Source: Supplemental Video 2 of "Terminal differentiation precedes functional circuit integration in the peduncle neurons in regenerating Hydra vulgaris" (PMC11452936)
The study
The authors made a transgenic Hydra line to record neural activity and the identity of one neuron type, the ec5 neurons of the peduncle (the foot region), in the same living animal. They use it in uninjured animals and in animals regrowing the foot after being cut in half.

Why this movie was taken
It is part of the baseline description of an uninjured, behaving animal, and shows single-cell tracking. Magenta is nuclear tdTomato, driven by the Hym176C regulatory region to mark ec5 nuclei; green is the calcium sensor GCaMP7s, expressed in all neurons and brighter when calcium rises. Small coloured dots appear to be the tracking markers for individual neurons. Three labelled views (XY, XZ, YZ) are maximum projections of the same volume, taken by SCAPE light-sheet microscopy at about 1.3 volumes per second, with the animal between coverslips 100 µm apart. Playback is 1X; no clock is printed. Scale bar 200 µm.

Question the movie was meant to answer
Can individual neurons be followed in 3D as the foot moves, and how does their calcium signal change over time, from cell to cell and relative to movement?

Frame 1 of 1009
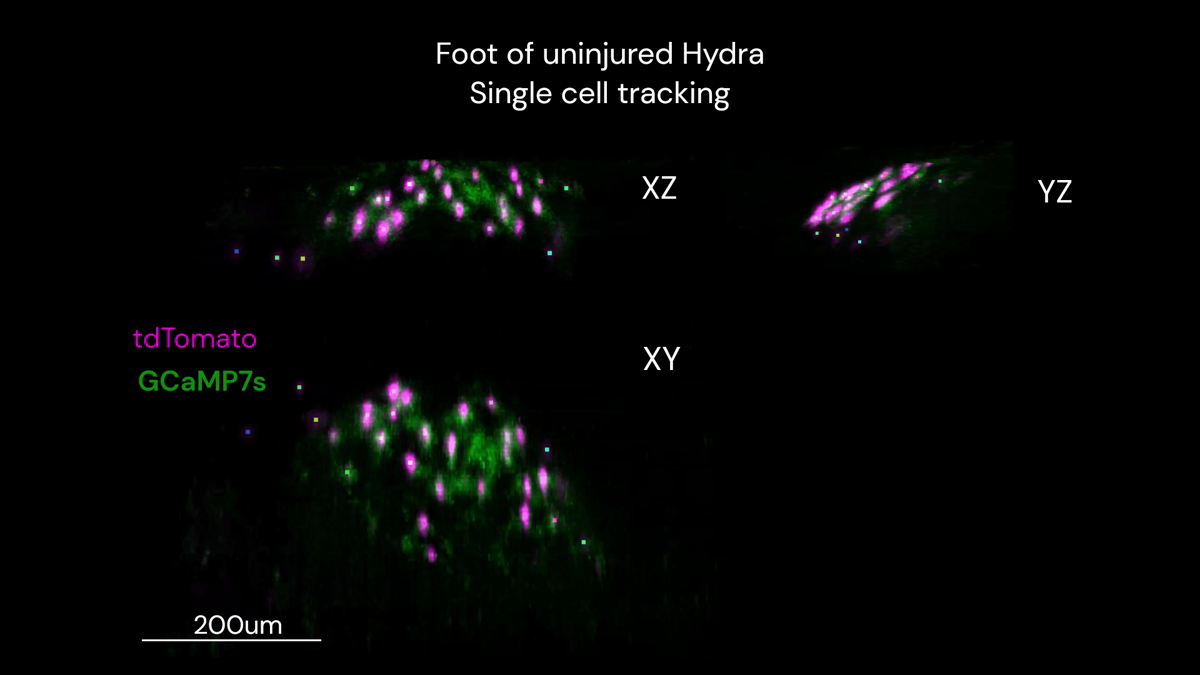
The Hydra foot is a tube of two epithelial layers, ectoderm outside and endoderm inside, whose cells carry contractile fibres and so serve as both skin and muscle. A diffuse nerve net runs through these layers. From other work, ec5 neurons are the peduncle's ectodermal population, express the neuropeptide gene Hym176C, and belong to the circuit that fires synchronously in contraction bursts, when longitudinal ectodermal fibres shorten the animal (PMC8144215, PMC10942621). The experiment asks whether each ec5 neuron can be followed as this muscular tissue deforms, and whether its calcium rises alone, with its neighbours, or with movement.

Here roughly two dozen tdTomato-marked ec5 nuclei lie spaced across the foot. They form an arch in XZ and a thin, slanting sheet in YZ, as expected for neurons in one curved epithelial layer around an unlabelled interior. Deeper neurons are faint or visible only by their tracking markers, probably because light is lost in the tissue.

GCaMP7s is widespread along the arch, strongest in a diffuse patch between ec5 nuclei, which may be neurites or other neurons, and it overlaps with many of the ec5 nuclei themselves. The net may therefore be active or settling from recent firing, but one frame gives no baseline and cannot show whether calcium is rising or falling, or whether the foot is relaxed or contracting.

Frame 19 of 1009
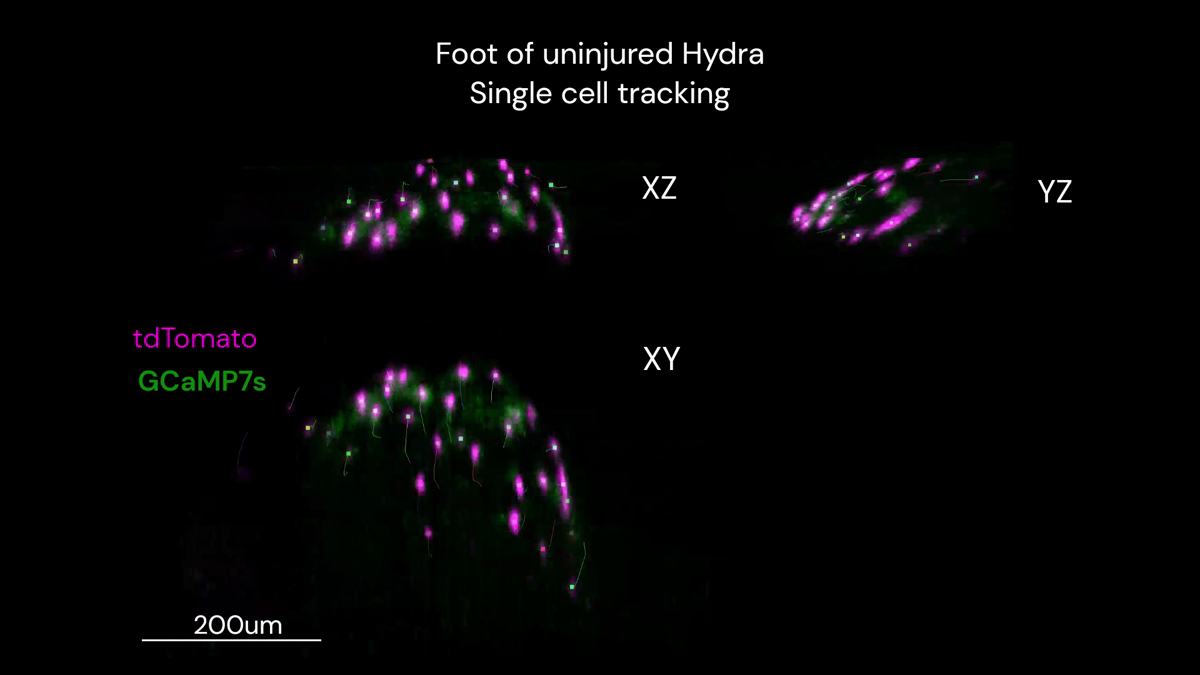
The foot is moving under its own musculature, and its epithelium carries the ec5 neurons along. Most ec5 nuclei on the near face travel up to about 50 µm toward the rounded edge of the arch. Those on one flank, and the deeper ones on the other, go the opposite way. Spacing widens behind the edge and tightens at it, so the tissue is deforming rather than drifting. A second, deeper row of nuclei becomes clear in YZ. The foot is probably elongating after a contraction, turning, or both.

Meanwhile, the diffuse GCaMP7s signal falls while tdTomato stays bright. This fits calcium settling after earlier activity, so the movie may have opened soon after a burst rather than in a quiet baseline; movement and early bleaching are alternatives. No shared ec5 rise accompanies the movement. One cell without visible tdTomato, away from the ec5 cluster, flashed briefly early on, probably another neuron type firing independently.

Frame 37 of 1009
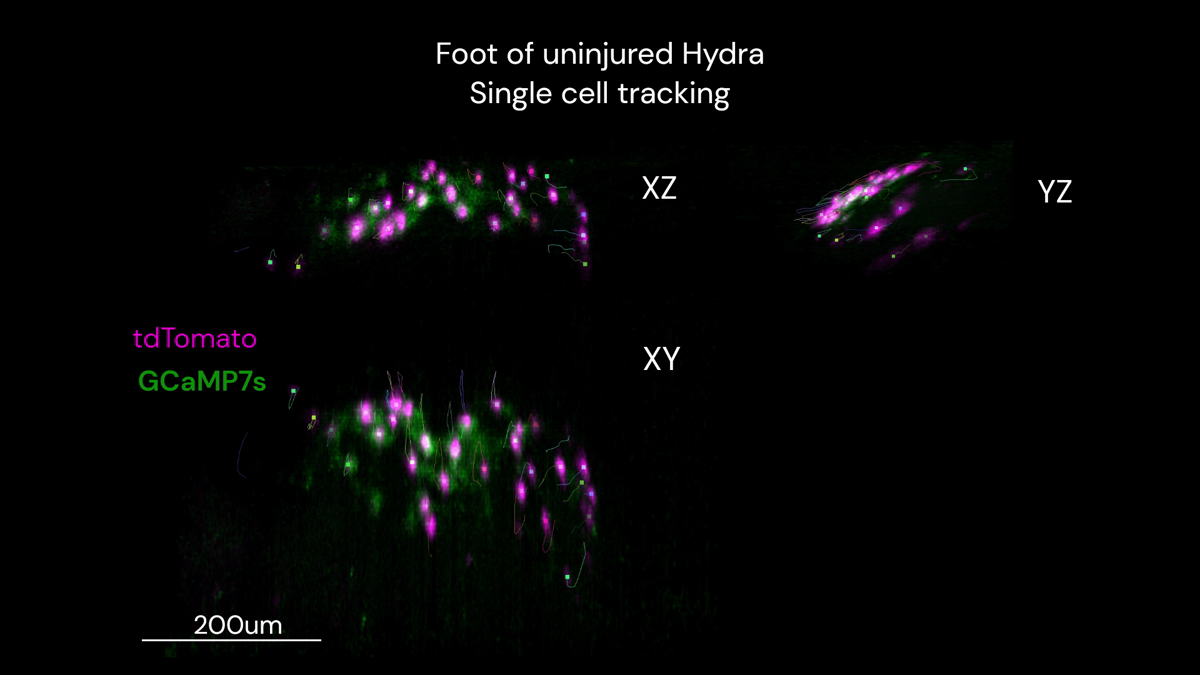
The foot stops extending, reverses and slowly contracts while calcium rises in its nerve net. Ec5 nuclei at the rounded edge are carried back about 30–50 µm, so their tracks fold into hairpins, while the ones farthest from the edge advance slightly. Their spacing along the foot shrinks by roughly a fifth as one flank moves outward, as expected if longitudinal ectodermal fibres shorten and a fluid-filled tube widens. This supports reading the earlier movement as elongation.

GCaMP7s builds over the same interval, first around the central ec5 cells, then in spots without visible tdTomato and the diffuse net between them. Flank ec5 cells change little, so the rise looks regional, though depth may hide some cells. In the XZ view more than half of the rise is already present as the last extension ends, before the nuclei turn back. Calcium therefore starts to climb no later than the reversal, at a sampling of about 0.8 s per volume. Later, tdTomato brightens too, by about a fifth against more than a third for GCaMP7s, so crowding adds to the signal but probably does not explain its start. It may be a contraction burst, but neither the rise nor the pull, about 3 µm per volume, is abrupt.

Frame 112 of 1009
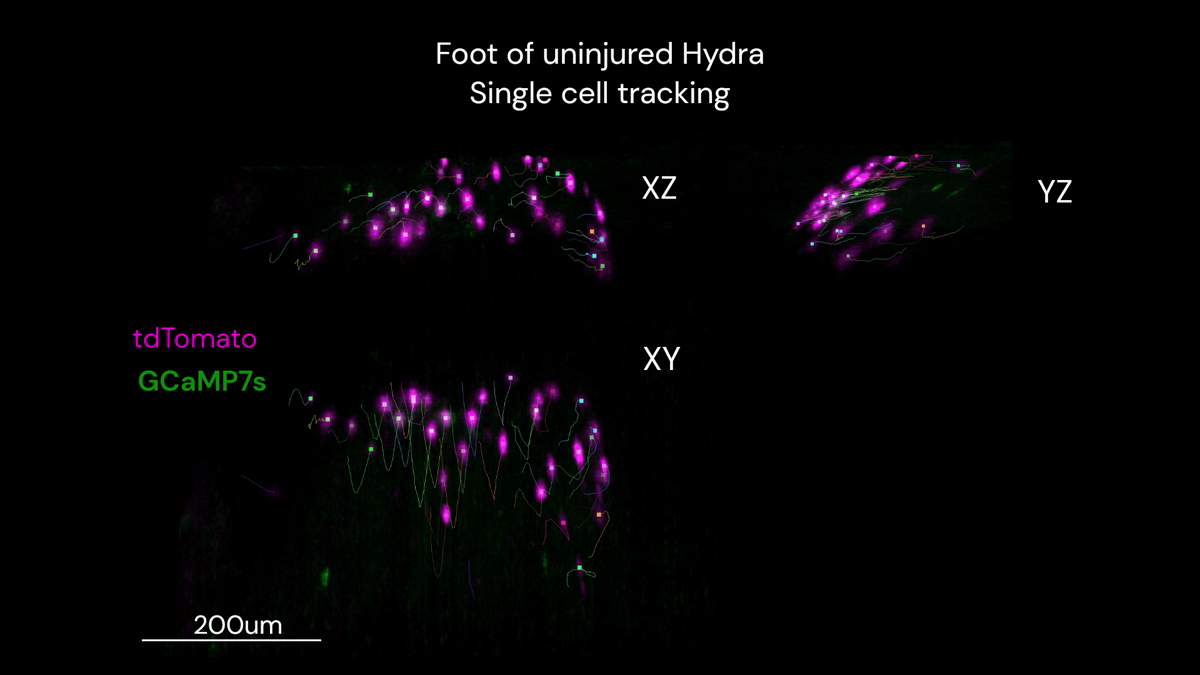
The foot completes its contraction and re-extends once calcium falls in the net. GCaMP7s holds near its peak at first while edge ec5 nuclei are carried back a further 40 µm or so. It then fades unevenly: the central net dims before the ec5 cells on one side, which stay bright longest. Shortening stalls during this decay, and with the signal almost gone the nuclei return past their starting positions, most of the way in a late, quick surge. This supports a burst that drives longitudinal ectodermal muscle, followed by relaxation as drive ends, though GCaMP7s's slow decay blurs when firing stopped and individual pulses are unresolved. tdTomato stays bright, so bleaching or depth poorly explains the fall.

Most cells also end about 15–20 µm toward one flank, so some of the widening I inferred may be bending or sideways shift.

As the foot extends, a tdTomato-negative cell away from the cluster is bright while ec5 cells are quiet, suggesting a separate circuit.

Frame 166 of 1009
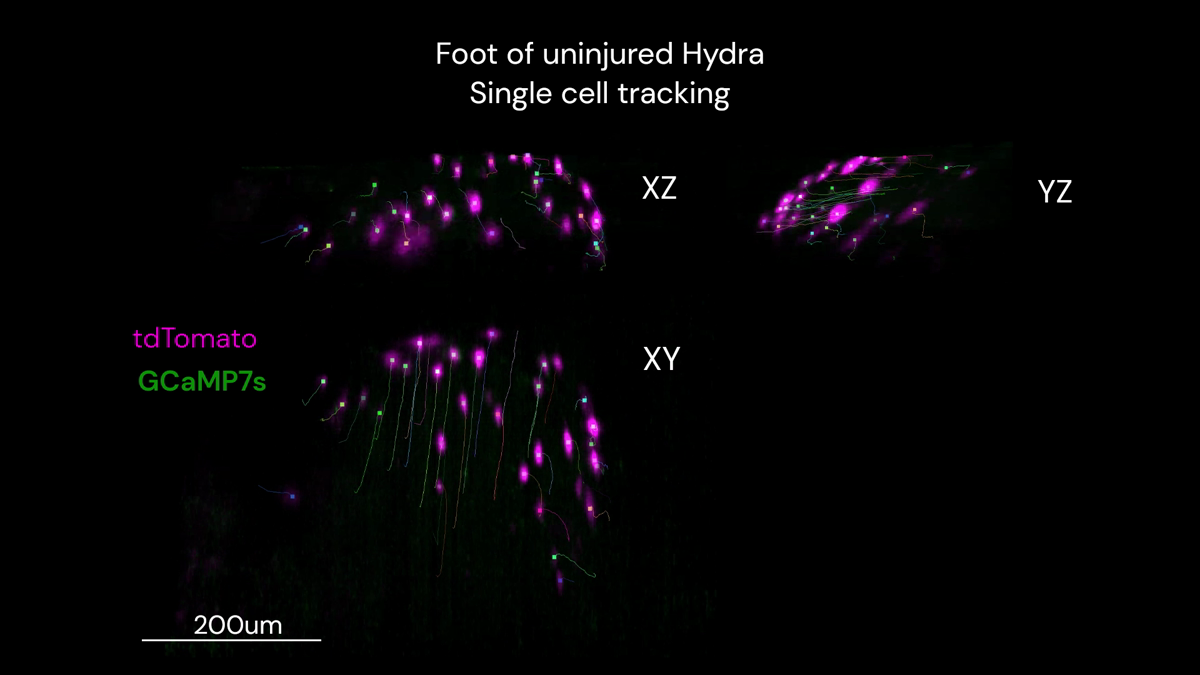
The foot keeps elongating and grows thinner while its ec5 circuit stays quiet. Ec5 nuclei at the rounded edge advance about 60 µm, those in mid-foot 30–40 µm, and the flank cells much less, so the tissue stretches along its length. Nuclei on both flanks also move inward, narrowing the foot by a little under a tenth. Such narrowing fits a fluid-filled tube in which longitudinal ectodermal fibres relax, and supports my earlier muscular reading over simple sideways drift; circular endodermal fibres may be squeezing too, but they are unlabelled.

Extension slows in the second half, as if nearing full length. GCaMP7s shows no shared ec5 rise, and the tdTomato-negative cell that was bright fades within the first few volumes while elongation continues, so its visible calcium rise is not needed throughout.

Most tracks survive this long travel, but one at the leading edge ends partway, perhaps because its neuron became too dim to follow.

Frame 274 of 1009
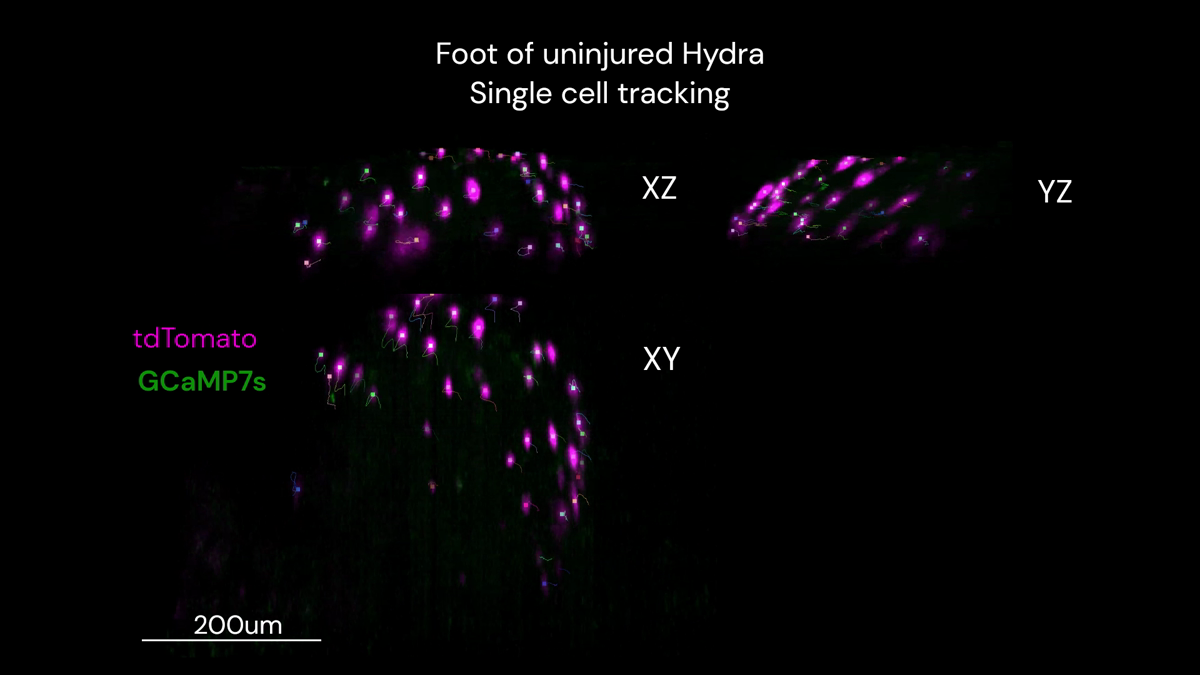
The foot keeps lengthening, now more slowly and in steps, while its ec5 circuit stays quiet. Ec5 nuclei near the leading edge advance about 30–45 µm and mid-foot cells about 15–25 µm, while one deeper along the midline barely moves. This gradient means the epithelium itself stretches. It corrects my suggestion that the foot was near full length; some edge cells now reach the limit of the imaged volume.

Between two advances the extension nearly pauses, and most cells swing about 10 µm toward one flank, then partly return, leaving sideways hooks in their tracks. One flank stays drawn in by 15–20 µm while the other hardly shifts, so this is bending as well as slight narrowing, perhaps from uneven longitudinal muscle tone.

No shared ec5 calcium rise accompanies either advance or swing. Late on, GCaMP7s glows weakly in a few tdTomato-negative spots and diffusely in mid-foot. That could be scattered activity in other neurons, but it is too faint to call a new burst.

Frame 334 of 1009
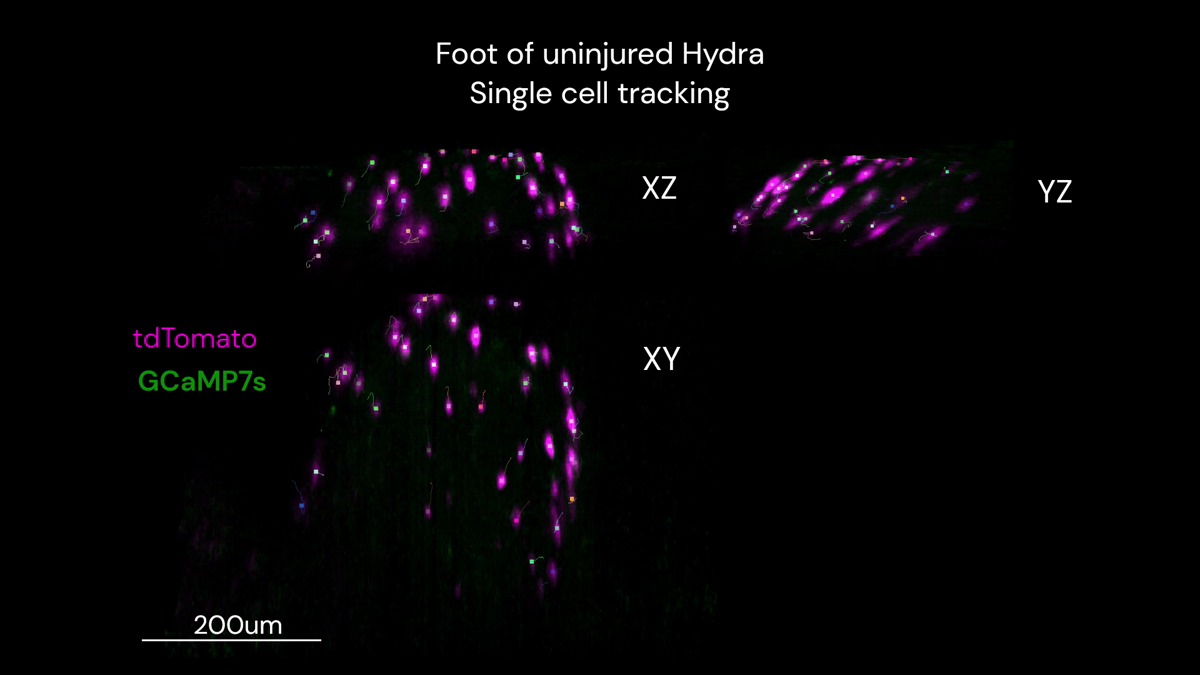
The extension gives way to a modest backward slide while the ec5 circuit stays quiet. Ec5 nuclei in mid-foot retreat about 20–28 µm, those nearer the edge mostly 7–20 µm, and several on one flank hardly move. Most of the shift comes early, then slows. The gradient is opposite to the burst-linked contraction: mid-foot tissue moves more than the edge, so spacing between them widens slightly rather than shrinking. The flanks also draw in a little, and many near-face cells rise about 10–15 µm in depth. The sheet is therefore probably being pulled, bent or slightly rolled, perhaps by muscle outside the imaged volume, rather than shortening locally.

GCaMP7s shows no shared ec5 rise, so this reversal does not need a visible ec5 burst. One tdTomato-negative cell beside the flank brightens briefly after most of the retreat, then fades, consistent with independent firing. Newly tracked nuclei appear along the same flank, probably because the shift in depth made them detectable.

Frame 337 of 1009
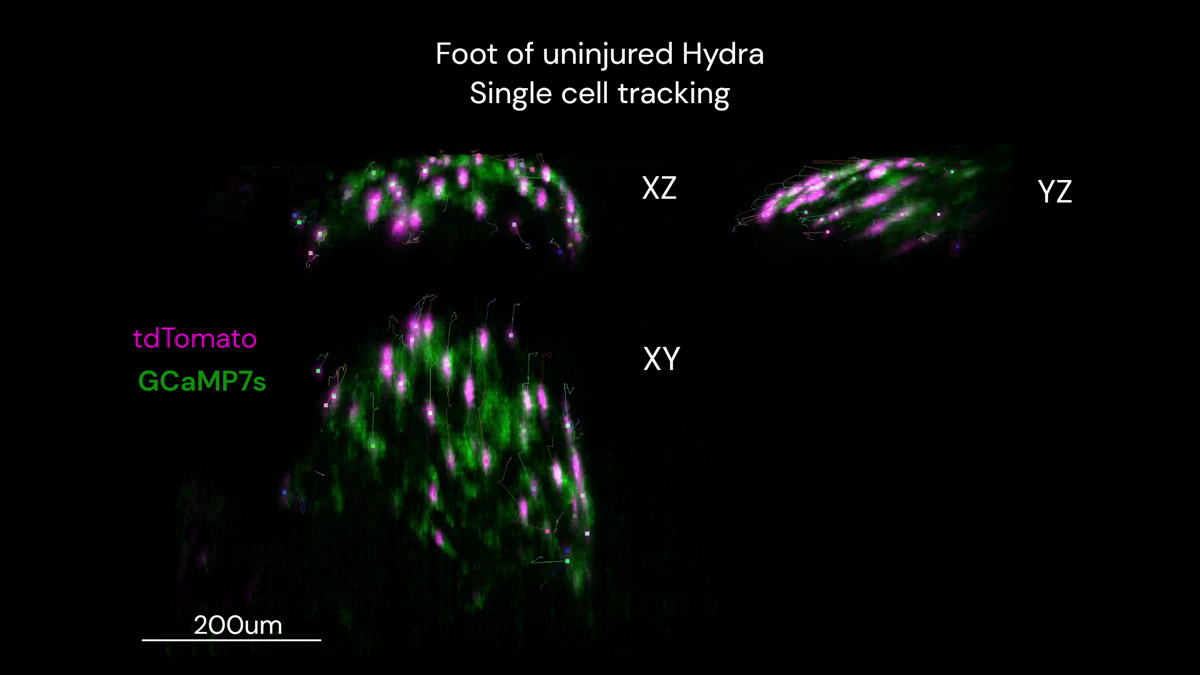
The nerve net fires a new burst and the foot contracts abruptly, ending the quiet extension. From one volume to the next, mid-foot ec5 nuclei are pulled back about 50–55 µm and leading-edge cells about 30–50 µm, while cells farthest from the edge retreat little. These far cells instead move outward, by up to about 40 µm on one flank and about 15 µm on the other. Spacing behind mid-foot shrinks by roughly a quarter, so the tissue shortens and widens, as expected when longitudinal ectodermal fibres contract around fluid. Unlike the preceding slide, this movement comes with strong calcium.

GCaMP7s jumps more than fourfold in that single step, almost foot-wide along the epithelial arch, in about half the tracked ec5 cells, tdTomato-negative spots and the diffuse net between, probably neurites. Other ec5 nuclei show little overlapping signal, so recruitment looks uneven, although depth and nuclear tdTomato can hide cytoplasmic calcium. Calcium and shortening appear in the same volume, so this step cannot show which led. With sensors restricted to ec5 neurons, the cells fire together and contraction usually follows within 0.4 s (PMC8144215), less than the time between volumes here. Most tracks survive the jump.

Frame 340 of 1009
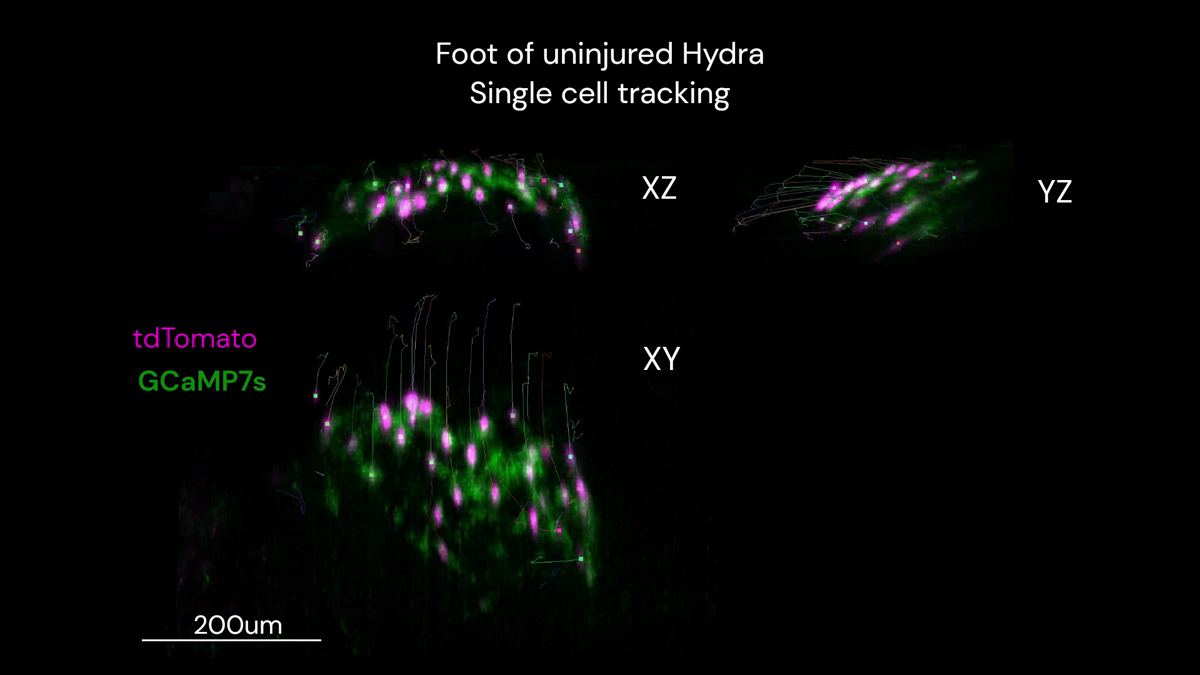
The burst contraction carries straight on into the next volume and now takes in the foot's rounded edge. Leading-edge ec5 nuclei are pulled back about 75–87 µm, mid-foot cells about 40–65 µm, and those farthest from the edge only 10–25 µm. The span between the first and last groups shortens by about a third. In the first step mid-foot moved most; now the edge catches up. One pull therefore runs on for more than a volume and reaches the edge late, perhaps because mid-foot muscle shortens first and drags the edge behind it.

Widening is slight, about 5–10 µm at each flank. Some edge nuclei also rise roughly 20 µm in depth, as if drawn up the sloping epithelial sheet.

GCaMP7s is still high along the arch, brightest in a mid-foot patch and one neighbouring ec5 cell, but it is already about a fifth below its jump. The larger edge displacement thus comes while calcium decays, as expected if one firing event is followed by a slower muscular pull; the sensor's own decay hides whether any drive continues. Most neurons remain tracked, but a few flank markers disappear.

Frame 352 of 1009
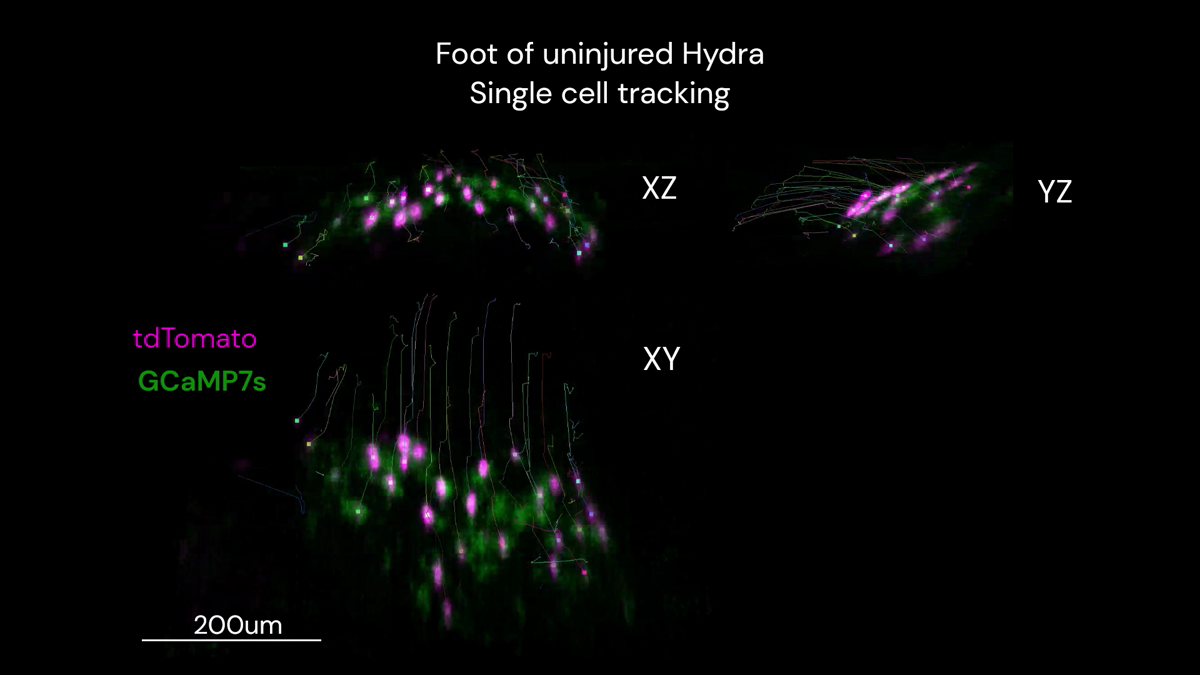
A second calcium pulse hauls the foot back again. At first the nuclei only creep, mostly 5 µm or less per volume, while GCaMP7s keeps fading. Then the signal brightens along the arch within one volume, about 3 s after the first jump, as ec5 nuclei farthest from the edge retreat about 25 µm and edge cells about 10 µm. In the next volume the whole midline is pulled back a further 30 µm while GCaMP7s already declines. Calcium thus peaks one volume before the largest displacement, which fits firing that precedes muscle shortening, although the pull starts in the same volume as the rise.

The far midline cells travel about 57 µm in total and the edge about 45 µm, so the spacing between them widens by roughly a tenth. Shortening has probably shifted to longitudinal ectodermal muscle beyond the mapped cells, perhaps in the body column. In other work, the foot circuit fires alone at burst onset and the body circuit joins in for later pulses (PMC8144215). The flanks spread about 10–20 µm each, consistent with displaced fluid widening the tube. Many cells also shift about 10–15 µm deeper, which could exaggerate the dimming at the end.

